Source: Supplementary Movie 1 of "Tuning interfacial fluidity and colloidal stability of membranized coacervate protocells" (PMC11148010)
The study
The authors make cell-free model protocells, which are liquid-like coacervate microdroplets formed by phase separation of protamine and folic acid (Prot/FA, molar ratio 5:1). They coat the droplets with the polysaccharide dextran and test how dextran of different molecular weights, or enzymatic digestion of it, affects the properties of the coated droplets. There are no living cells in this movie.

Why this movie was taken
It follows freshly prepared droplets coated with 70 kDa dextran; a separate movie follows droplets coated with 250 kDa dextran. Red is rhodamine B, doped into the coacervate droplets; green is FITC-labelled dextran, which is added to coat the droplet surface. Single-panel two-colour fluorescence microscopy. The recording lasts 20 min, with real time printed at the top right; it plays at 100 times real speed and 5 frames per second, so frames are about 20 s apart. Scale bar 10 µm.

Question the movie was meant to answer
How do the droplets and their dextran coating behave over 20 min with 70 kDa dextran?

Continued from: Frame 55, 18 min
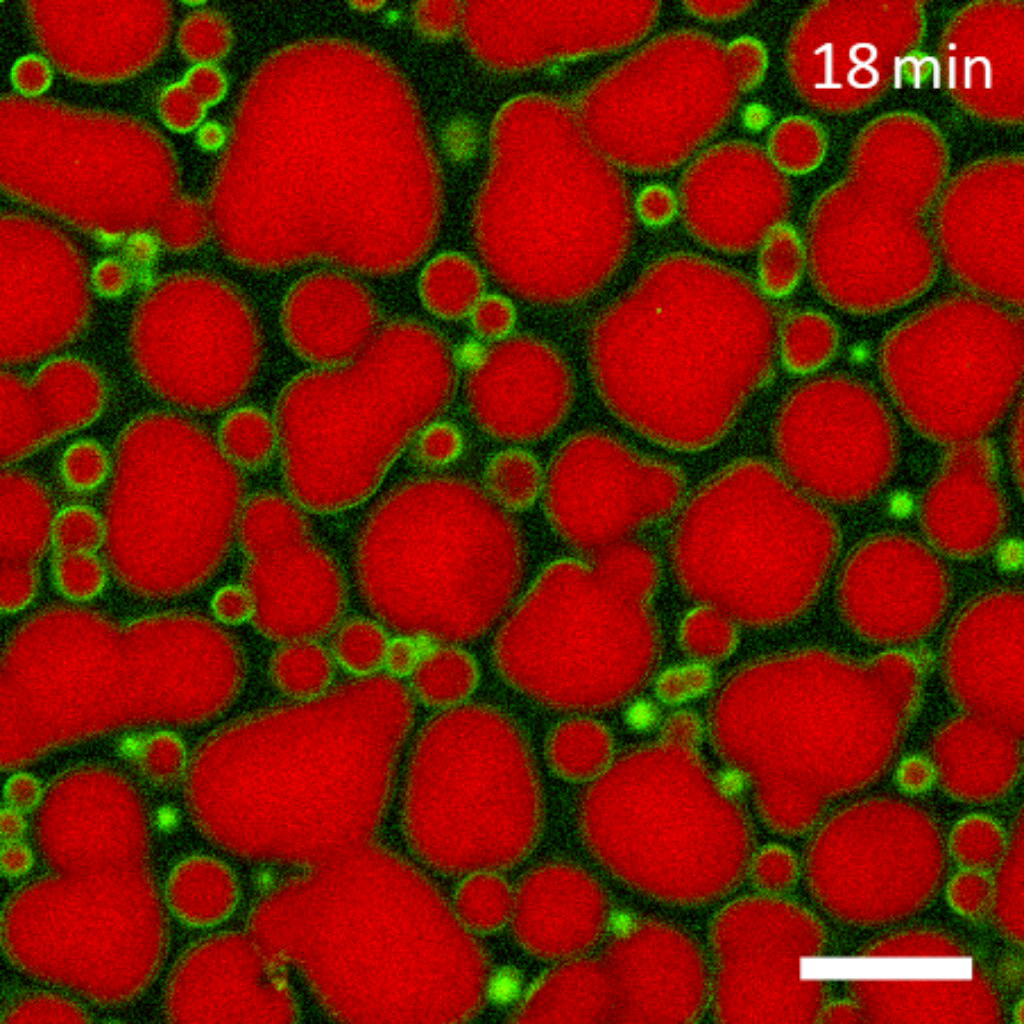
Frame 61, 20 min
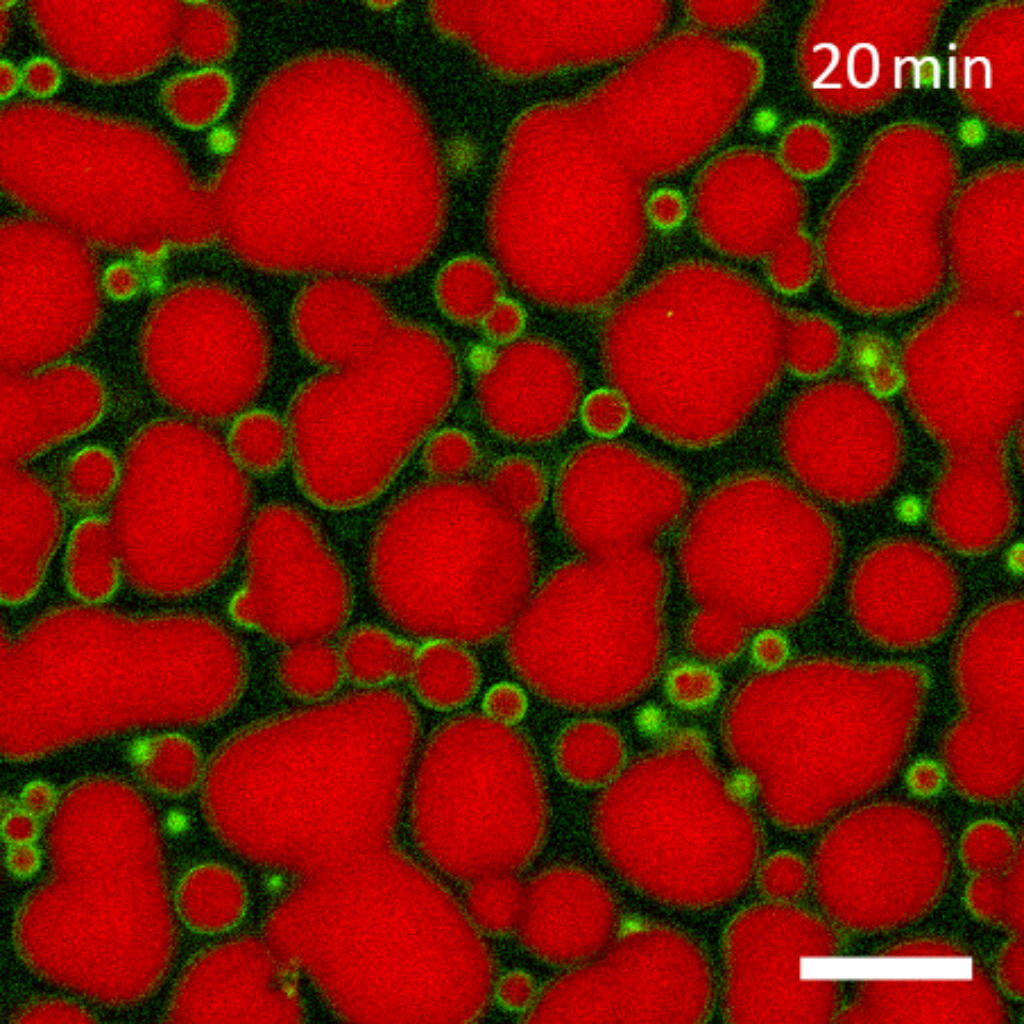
Fusion is now linking the largest protocells into connected bodies, so the 70 kDa coat has not stabilised the population over 20 min. Above centre, two large droplets merged into a bent body about 20 µm long. At upper left, a small droplet caught between the blunt, formerly three-lobed droplet and its elongated neighbour became the neck that joins them, and the two bodies beside the central droplet also connected. New necks still open, but the lobed outlines of the large bodies now hardly change over a minute.

Relaxation is slow even in small droplets. At upper left, a brightly rimmed pair merged into a body only about 4 µm long, yet it is still elongated more than 2 min later, with an e-fold time near 2 min; bodies of that size took about 15 s at 5 min. Fusion and rounding have therefore come apart: contacts still fail, but the joined liquid responds roughly ten times more sluggishly. FITC-dextran crowded onto shrinking surfaces may lower interfacial tension or stiffen the coat; ageing of the protamine/folate phase, contact with neighbours or spreading on the chamber floor could also contribute. The dim rhodamine patch in the central droplet is still visible about 8 min after its cores joined. Some small coated droplets remain separate, so contact times still vary widely.

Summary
Protamine and folic acid condense into liquid protocells that take up rhodamine B, while FITC-dextran gathers at their surface. Surface tension favours fusion; the dextran probably delays it until chains and trapped water clear a contact. At 0 min most coated droplets were round, 1–3 µm wide, and some touched without merging. By 3–5 min more droplets had entered the plane, probably by settling, and crowded neighbours fused; a merged pair near the centre was nearly round within about 60 s. From 7 to 10 min products fused again before relaxing, and bodies of a given size began to round up more slowly. At about 12 min a dim-cored droplet joined a brighter one, and its dim patch was still visible at 20 min. By 15 min fusion had reached the largest droplets, making a three-lobed body about 14 × 15 µm whose cleft shrank to a dent by 18 min. At 20 min many large protocells were lobed or connected and almost unchanging in shape, the longest measured about 20 µm, and some small coated droplets remained separate.

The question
The movie clearly answers how the droplets behave: with 70 kDa dextran they coarsen by repeated fusion, so the coat does not keep them stable. Droplet number peaked near 370 at 2 min and fell to about 100 at 20 min while rhodamine-filled area rose to about 70%. In the authors' companion movie with 250 kDa dextran the field fills to a similar area, but number climbs to about 750 and the median droplet stays near 2 µm, so the longer chains resist fusion under comparable crowding. The coat is answered only partly: FITC-dextran rims persist and re-form around merged outlines without obvious walls across the cores, which suggests a mobile layer, but focus shifts prevent judging coat loss. With no uncoated droplets, the delay due to 70 kDa dextran itself remains untested.

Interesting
First, relaxation slows with age as well as size. Bodies of 3–4 µm lose elongation with an e-fold time of about 15 s at 5 min and about 2 min at 20 min. The dextran coat may lower tension or stiffen, the core may age, or droplets may spread on the chamber floor. Sure of the slowing, unsure of the cause; fusing size-matched pairs with optical tweezers at set ages, plus core microrheology, would test this.

Second, dye mixes far more slowly than shape relaxes. A two-tone 5 µm droplet formed at 2 min was round within 40 s but took about 5 min to even out, which implies rhodamine diffusion of roughly 0.01 µm²/s; the larger body made at about 12 min was still unmixed after 8 min. Fairly sure; FRAP in the core would test it.

Third, small droplets keep brighter FITC-dextran rims than large ones, and bright flanks mark some lobes for minutes. The size trend is already present at 0 min and in the 250 kDa movie, so fusion alone does not create it, and brighter rims did not measurably predict which small droplets lasted. Fairly sure of the pattern, unsure of the cause; confocal stacks and FRAP at the rim would separate density, mobility and focus.

